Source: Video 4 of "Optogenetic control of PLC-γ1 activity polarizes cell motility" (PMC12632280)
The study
The authors use blue light to recruit PLC-γ1, an enzyme that hydrolyses the membrane lipid PIP2, to the plasma membrane of Plcg1-null mouse embryonic fibroblasts, and test what this does to cell motility.

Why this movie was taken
It tests the role of conventional PKC, which acts downstream of the PLC-γ1 product DAG. Left: control cell expressing the light-recruited HaloTag without PLC-γ1 (Halo). Middle: PLC-γ1 with the cancer-associated activating mutation S345F, with vehicle (DMSO). Right: S345F with 1 µM Gö6976, a conventional PKC inhibitor. Top row: confocal images of the JF646-labelled HaloTag, shown in inverted grey (darker is brighter signal). Bottom row: maps comparing each frame's cell mask with the mask just before illumination: red, protruded pixels; blue, retracted; tan, common; black line, the pre-illumination outline. The dotted blue box marks the region lit with a 488-nm laser; when the light goes on or off is not stated. Frames are 15 s apart; the clock runs from 00:00 to 20:13 (min:s). Scale bar 20 µm.

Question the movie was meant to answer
Does the cell edge change, near the box or elsewhere, and does this differ between the three conditions?

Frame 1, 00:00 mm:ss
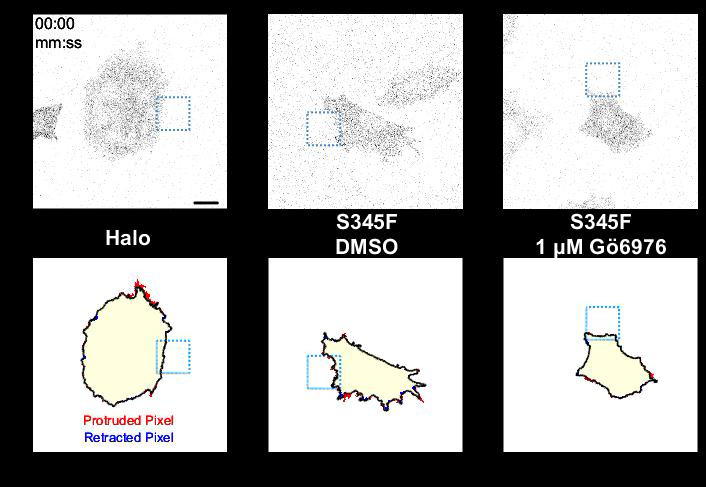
These are three fibroblasts lacking their own PLC-γ1, so the enzyme available to act is the one blue light brings to the plasma membrane. There PLC-γ1 cleaves PIP2 into IP3, which releases stored calcium, and DAG, which stays in the membrane; calcium and DAG together activate conventional PKC. PIP2 loss can itself weaken membrane-actin attachment and alter actin regulators, while in other fibroblast work PLC/PKC signalling regulates myosin IIA during chemotaxis [PMC7164671]. S345F raises the enzyme's activity, the Halo control tests light and tag recruitment without catalysis, and Gö6976 asks whether an edge response needs conventional PKC.

For now, all three cells appear close to their reference state. The HaloTag signal is spread through each cell body with no band along the membrane facing the box, as expected of a mainly cytosolic protein, although the grainy signal could hide weak recruitment. The masks nearly match the pre-illumination outlines. One projection of the Halo cell, away from its box, reaches a little beyond the outline; since that outline is taken just before illumination, this is edge the cell has yet to withdraw rather than new protrusion. The DMSO cell's spiky margin has small patches of gain and loss, probably ordinary edge fluctuation plus segmentation noise. The cells start with different shapes: broad and rounded, elongated and spiky, and small and compact, so each is best judged against its own outline.

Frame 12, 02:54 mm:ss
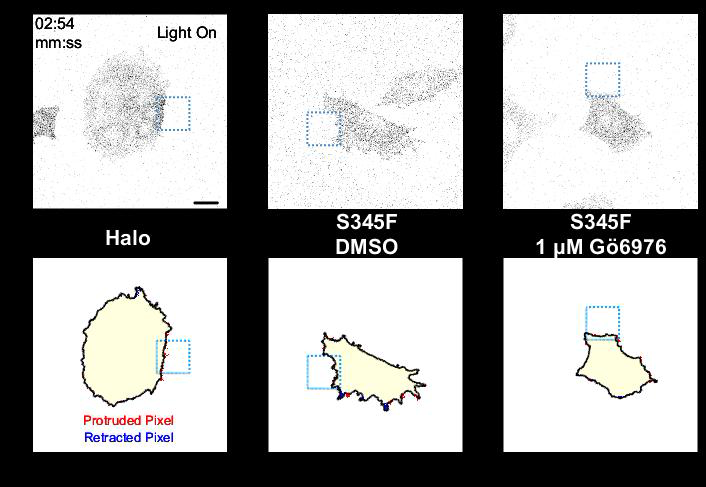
Blue light has now switched on recruitment, and the Halo cell shows it first: the "Light On" label and a HaloTag band along the membrane inside the box both appear at 02:39, within about 25 s of the last dark frame at 02:15, and the band is denser still by 02:54. Nothing comparable forms elsewhere in the cell, so illuminated membrane is probably capturing tag that diffuses in from the cytosol. Neither S345F cell has a visible band; the larger fusion may diffuse more slowly or be expressed less, or the grain may hide it, so comparable recruitment there cannot be assumed yet.

No cell has clearly changed its edge. The Halo cell's thin protruded strip in the box may be only the mask following brighter membrane, and the S345F changes are no larger than their fluctuation before light.

The masks match their outlines almost perfectly at 02:15, so the reference comes from about then. By that time the Halo cell had already drawn in the projection that overreached its outline at the start, so some of its edge moves without any light.

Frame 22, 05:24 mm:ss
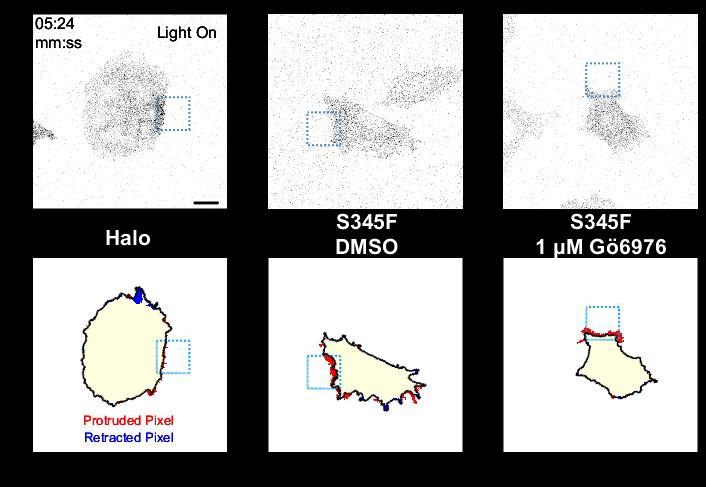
Both S345F cells have begun pushing their edge out where the light falls, so conventional PKC activity does not seem necessary to start protrusion, assuming Gö6976 is working. Until about 04:24 the specks of gain inside each box are no larger than edge fluctuation before light; from about 04:39, two minutes into illumination, both lit edges rise together, and by 05:24 each carries a nearly continuous strip averaging a little over one micrometre. That delay is far longer than the seconds the control tag needs to reach the membrane, so products of the enzyme or actin remodelling probably have to build up first.

HaloTag also looks slightly denser along the lit DMSO edge, but this appears only as the edge advances and no band preceded it, so recruitment of S345F is likely rather than shown.

The Halo cell keeps its strong band, yet its lit edge barely moves; it mainly withdraws a projection away from the box. Light and tag capture alone therefore do not explain the response, and brighter membrane enlarging the mask is a less likely cause. Probably PIP2 hydrolysis loosens membrane-cortex attachment or frees actin regulators such as cofilin; calcium or Gö6976-insensitive PKCs could also contribute.

The DMSO cell also gains at its spiky margin outside the box, but that edge fluctuated before light. The inhibited cell may yet differ in how far it protrudes or for how long.

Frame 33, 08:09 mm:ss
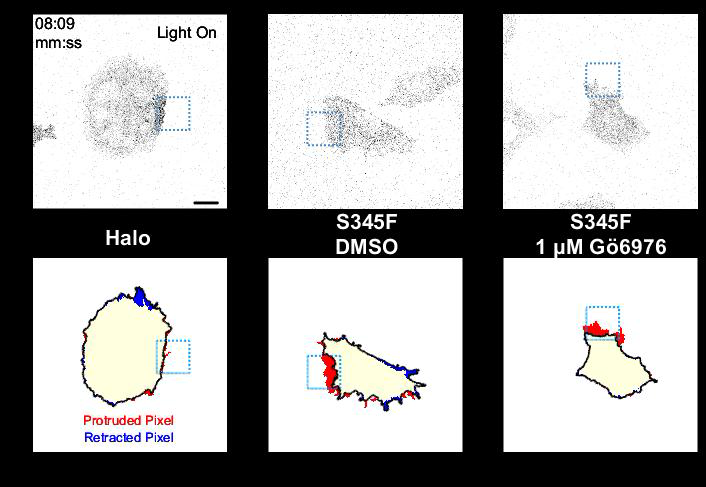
Both S345F cells are extending their lit edges further, and the advance is slow and persistent, now averaging about 5 µm in the DMSO cell and 4 µm in the Gö6976 cell. Growth over minutes fits actin-driven lamellipodial protrusion better than a bleb, which usually inflates and retracts within a minute or two. PIP2 hydrolysis in the light therefore probably keeps favouring actin assembly, though actin is not labelled here.

The shape of the advance now differs. In the DMSO cell the strip thickens to several micrometres along the whole lit edge, while the Gö6976 cell concentrates its gain into one lobe inside the box and a smaller one at its corner. Conventional PKC might help spread or stabilise protrusion, but this cell is smaller and its lit edge is a different shape.

From about 06:24 the DMSO cell also loses area along its tapered end, away from the light, which the inhibited cell does not clearly do. This may be early rear retraction, perhaps myosin-driven, but the loss is still small, about 60 µm².

The Halo cell keeps its band and an almost stationary lit edge, while its distant withdrawal nearly doubles to about 105 µm². Edge loss of the DMSO size can therefore still occur without PLC-γ1.

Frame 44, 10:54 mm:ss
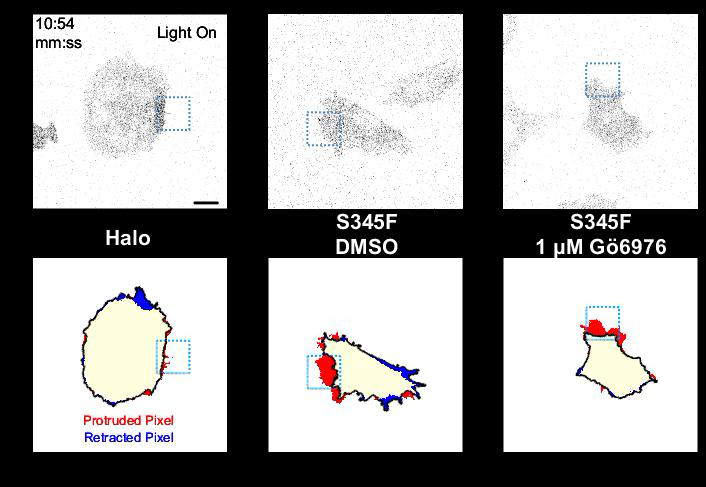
The DMSO cell is becoming more polarised along the axis set by light. Its lit edge has advanced about nine micrometres on average, with new gain spreading just past the box, while area loss lengthens along the tapered far end. On the side margin, some earlier small gains have gone. Front extension and rear loss now build together, so they are probably coupled, perhaps through membrane tension or myosin II contraction, although neither is measured here.

The inhibited cell also sustains protrusion, averaging about seven micrometres and reaching past the box corners, but its rear stays on its outline and even gains slightly at one tip. Conventional PKC may therefore matter more for rear retraction than for the lit front, a guess resting on one cell each.

Its gain levelled into a thinner strip along the whole lit edge around 09:09–09:55 before a lobe regrew by 10:24, so my earlier contrast in protrusion shape is weakened; ruffling or masking of its faint edge could explain this.

The Halo cell keeps its band and shows no sustained lit-edge advance. Its withdrawal away from the box, about 135 µm², is nearly as large as the DMSO rear loss of about 150 µm², so what marks out the DMSO loss so far is its place opposite an advancing front, not its size.

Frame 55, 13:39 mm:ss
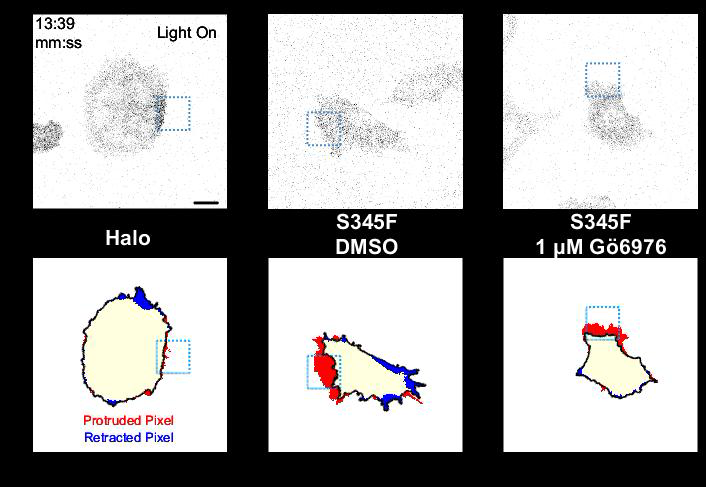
The DMSO cell is still pushing its front out, though more slowly, and is widening it. Its mean advance in the light grows from about 9 to 11.5 µm between 10:54 and 13:39, and the gain now runs continuously past both ends of the box. Signals such as DAG or calcium may spread beyond the lit membrane, or the actin front may propagate sideways, while membrane tension or adhesion increasingly limits its depth. Area loss at the tapered far end grows from about 150 to 250 µm² in the same interval, so front and rear changes still go together, and this loss now clearly exceeds the Halo cell's, which has levelled off near 140 µm².

The Gö6976 cell maintains its lit front without clearly adding to it. Its lobe breaks into short projections by about 11:54, then levels into a strip along the whole lit edge, suggesting repeated extension and withdrawal, although its faint edge makes the mask uncertain. Its front has thus stalled at roughly seven micrometres while the DMSO front advances, which hints that conventional PKC helps sustain protrusion, though cell size differs. The rear still holds its outline, and the small gain at one tip has mostly gone, so that was probably fluctuation.

The Halo cell keeps its band, with only flickering specks of gain at the lit edge.

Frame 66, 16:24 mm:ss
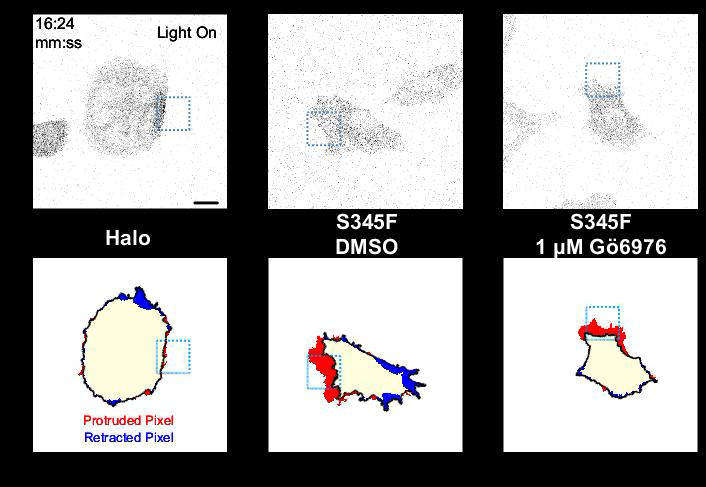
The DMSO cell keeps its polarity but is redistributing its front. Its mean advance peaks near 12 µm around 14:24 and then slips back to about 10 µm by 16:24, most clearly in the middle of the lit front, while gain fills out at and beyond one end of the box, where the edge now reaches furthest. That fits a lamellipodium that turns over and spreads sideways under a limit on its extension, whether from tension, adhesion or actin supply. Rear retraction slows as well: loss at the tapered end grows at only about 13 µm² per minute, against nearly 40 in the previous interval. Front and rear therefore slow together, which supports coupling between them, through membrane tension, pulling by the front or contraction tuned to it, more than a steady contraction acting alone.

The Gö6976 cell still cycles its lit protrusion between spikes, lobes and a strip, its gain spreads past both box corners and along one flank, and its rear stays close to its outline. Spread beyond the lit membrane therefore does not need conventional PKC.

The Halo cell keeps its band and an almost stationary edge. An unlit neighbour crawls further into view beside it, so cells in this field, presumably also Halo-expressing, can still move.

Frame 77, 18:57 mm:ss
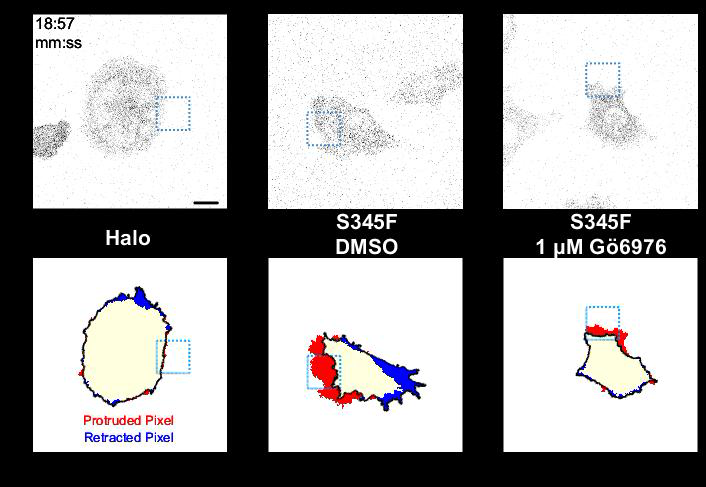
The light has gone off, and membrane recruitment is reversing faster than the cell shape it produced. The "Light On" label disappears between 17:39 and 17:42; the Halo cell's band is still full at 17:42, about two thirds at 17:57, under a fifth at 18:12 and absent at 18:57. Its tag probably returns to the cytosol as the light-sensitive binding pair relaxes in the dark, half of it within about 20 s. S345F release cannot be seen directly in this grain.

The DMSO front had advanced again before light-off and still holds about a minute later, with gain now running further along one side. Its tapered end loses area much faster, from about 360 to 475 µm² in 75 s. Remaining DAG, assembled actin and adhesions, or established polarity could outlast the enzyme at the membrane, and contraction could carry the rear forward.

The Gö6976 cell drops from two lobes around 17:39–17:57 to a thin strip, losing about a third of its gained area by 18:57. That might be early decay of protrusion, although it flattened under light as well. Its rear still does not retract, strengthening that contrast with DMSO, though with one cell each.

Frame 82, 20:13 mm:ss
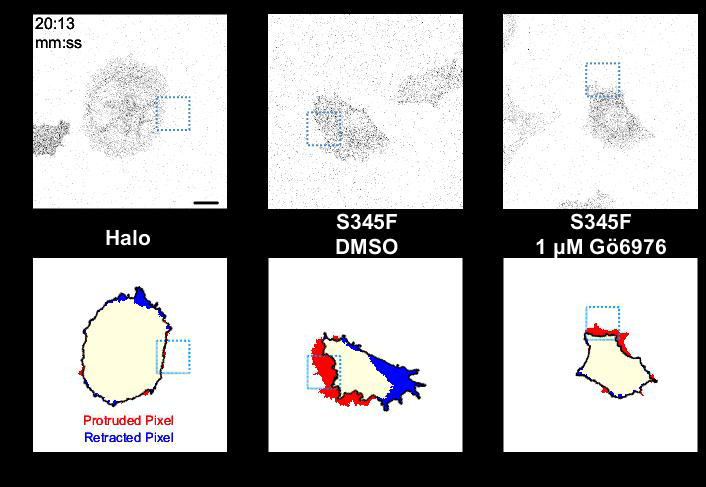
In the DMSO cell, the front is starting to give way while the rear keeps retracting. Between 18:57 and 20:13, roughly one and a quarter to two and a half minutes after light-off, the lit front slips from about 13.5 to 11 µm, whereas loss at the tapered end deepens to about 600 µm². Since light-off the rear has lost about 108 µm² per minute, some three times its rate just before. The front therefore probably needs continued PLC-γ1 activity: as PIP2 recovers and DAG is cleared, actin assembly may fall behind retrograde flow. Rear contraction seems to outlast that signal or even to be released by its loss. The front also fluctuated under light, however, and gain along one side persists.

The Gö6976 cell keeps only a thin strip and rebuilds no lobe. Its gain in the box is about 40% below its value at light-off, so the flattening that began by 18:12 was probably real decay, and it came sooner than in the DMSO cell. Its rear remains on its outline. The Halo cell stays still without its band.

By the end, both S345F cells have protruded at the lit edge and begun to recede in the dark, but only the DMSO cell has clearly retracted its rear. This suggests conventional PKC helps link front to rear and sustain the front rather than starting protrusion, though with one cell each, differing in shape, that remains tentative.

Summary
Blue light brings the HaloTag construct to nearby membrane, where S345F PLC-γ1 should cleave PIP2 into IP3 and DAG. Light came on between 02:15 and 02:39, and the Halo control formed a membrane band within the box at once, but its lit edge stayed almost still. No S345F band could be seen. Even so, both S345F cells began advancing their lit edges at about 04:39, two minutes into light, forming nearly continuous strips by 05:24. The DMSO front advanced about 12 µm by 14:24, slipped back, then reached about 13 µm by light-off, widening past the box, while its tapered rear lost area from about 06:24. The Gö6976 front stalled near 7 µm from about 11:00, cycling between lobes and a strip, and its rear held. Light went off between 17:39 and 17:42, and the Halo band was gone by 18:57. The Gö6976 front receded within a minute and the DMSO front after 18:57, while the DMSO rear retracted faster. PLC-γ1 activity probably favours local actin assembly, with conventional PKC helping sustain the front and couple it to the rear, but actin, lipids and PKC activity were not imaged.

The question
The movie answers this partly. Edge change is clear: both S345F cells protrude at the lit edge and the Halo cell does not (05:24, 10:54, 16:24). Conventional PKC therefore seems unnecessary to start protrusion, if Gö6976 was working. The difference lies later: the DMSO front goes nearly twice as far by light-off, and its tapered rear retracts by about 600 µm² by 20:13, whereas the Gö6976 rear stays within about 20 µm² of its outline. The Halo cell also withdrew about 150 µm² of a distant projection, matching the DMSO loss until about 11:00, so distant retraction alone is not specific to PLC-γ1. Uninhibited S345F cells in the study's other movies also lose area away from the light, which supports the link. Still, with one inhibited cell, differing in size, shape and perhaps recruitment, PKC's role remains tentative; Gö6976 also inhibits protein kinase D1 [PMC5217271].

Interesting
First, the DMSO rear slowed when its front slipped back (13:39–16:24), sped up as the front re-advanced, then retracted three times faster after light-off. Front and rear seem coupled under light, and contraction may be released or outlast the signal in the dark. The timing is clear in this cell, the cause uncertain; imaging myosin light chain while adding a ROCK or myosin II inhibitor at light-off would test it.

Second, gain spreads past the box in both S345F cells, and in the DMSO cell along an unlit side by 20:13. DAG or calcium may spread, or the actin front may propagate sideways. I am fairly sure of the spread but less sure of its cause, because the DMSO margin fluctuated before light. DAG, calcium and actin reporters, with differently sized boxes, could separate these.

Third, the Gö6976 front stalls, repeatedly flattens and re-forms lobes, and recedes soonest in the dark. Conventional PKC might stabilise protrusions through adhesion or by restraining myosin II at the front, since PKC phosphorylation of its light chain favours a less active state in vitro [PMC3257205]. Confidence is low, because its edge is faint; a membrane marker, paxillin and myosin imaging and kymographs across many cells would test it.

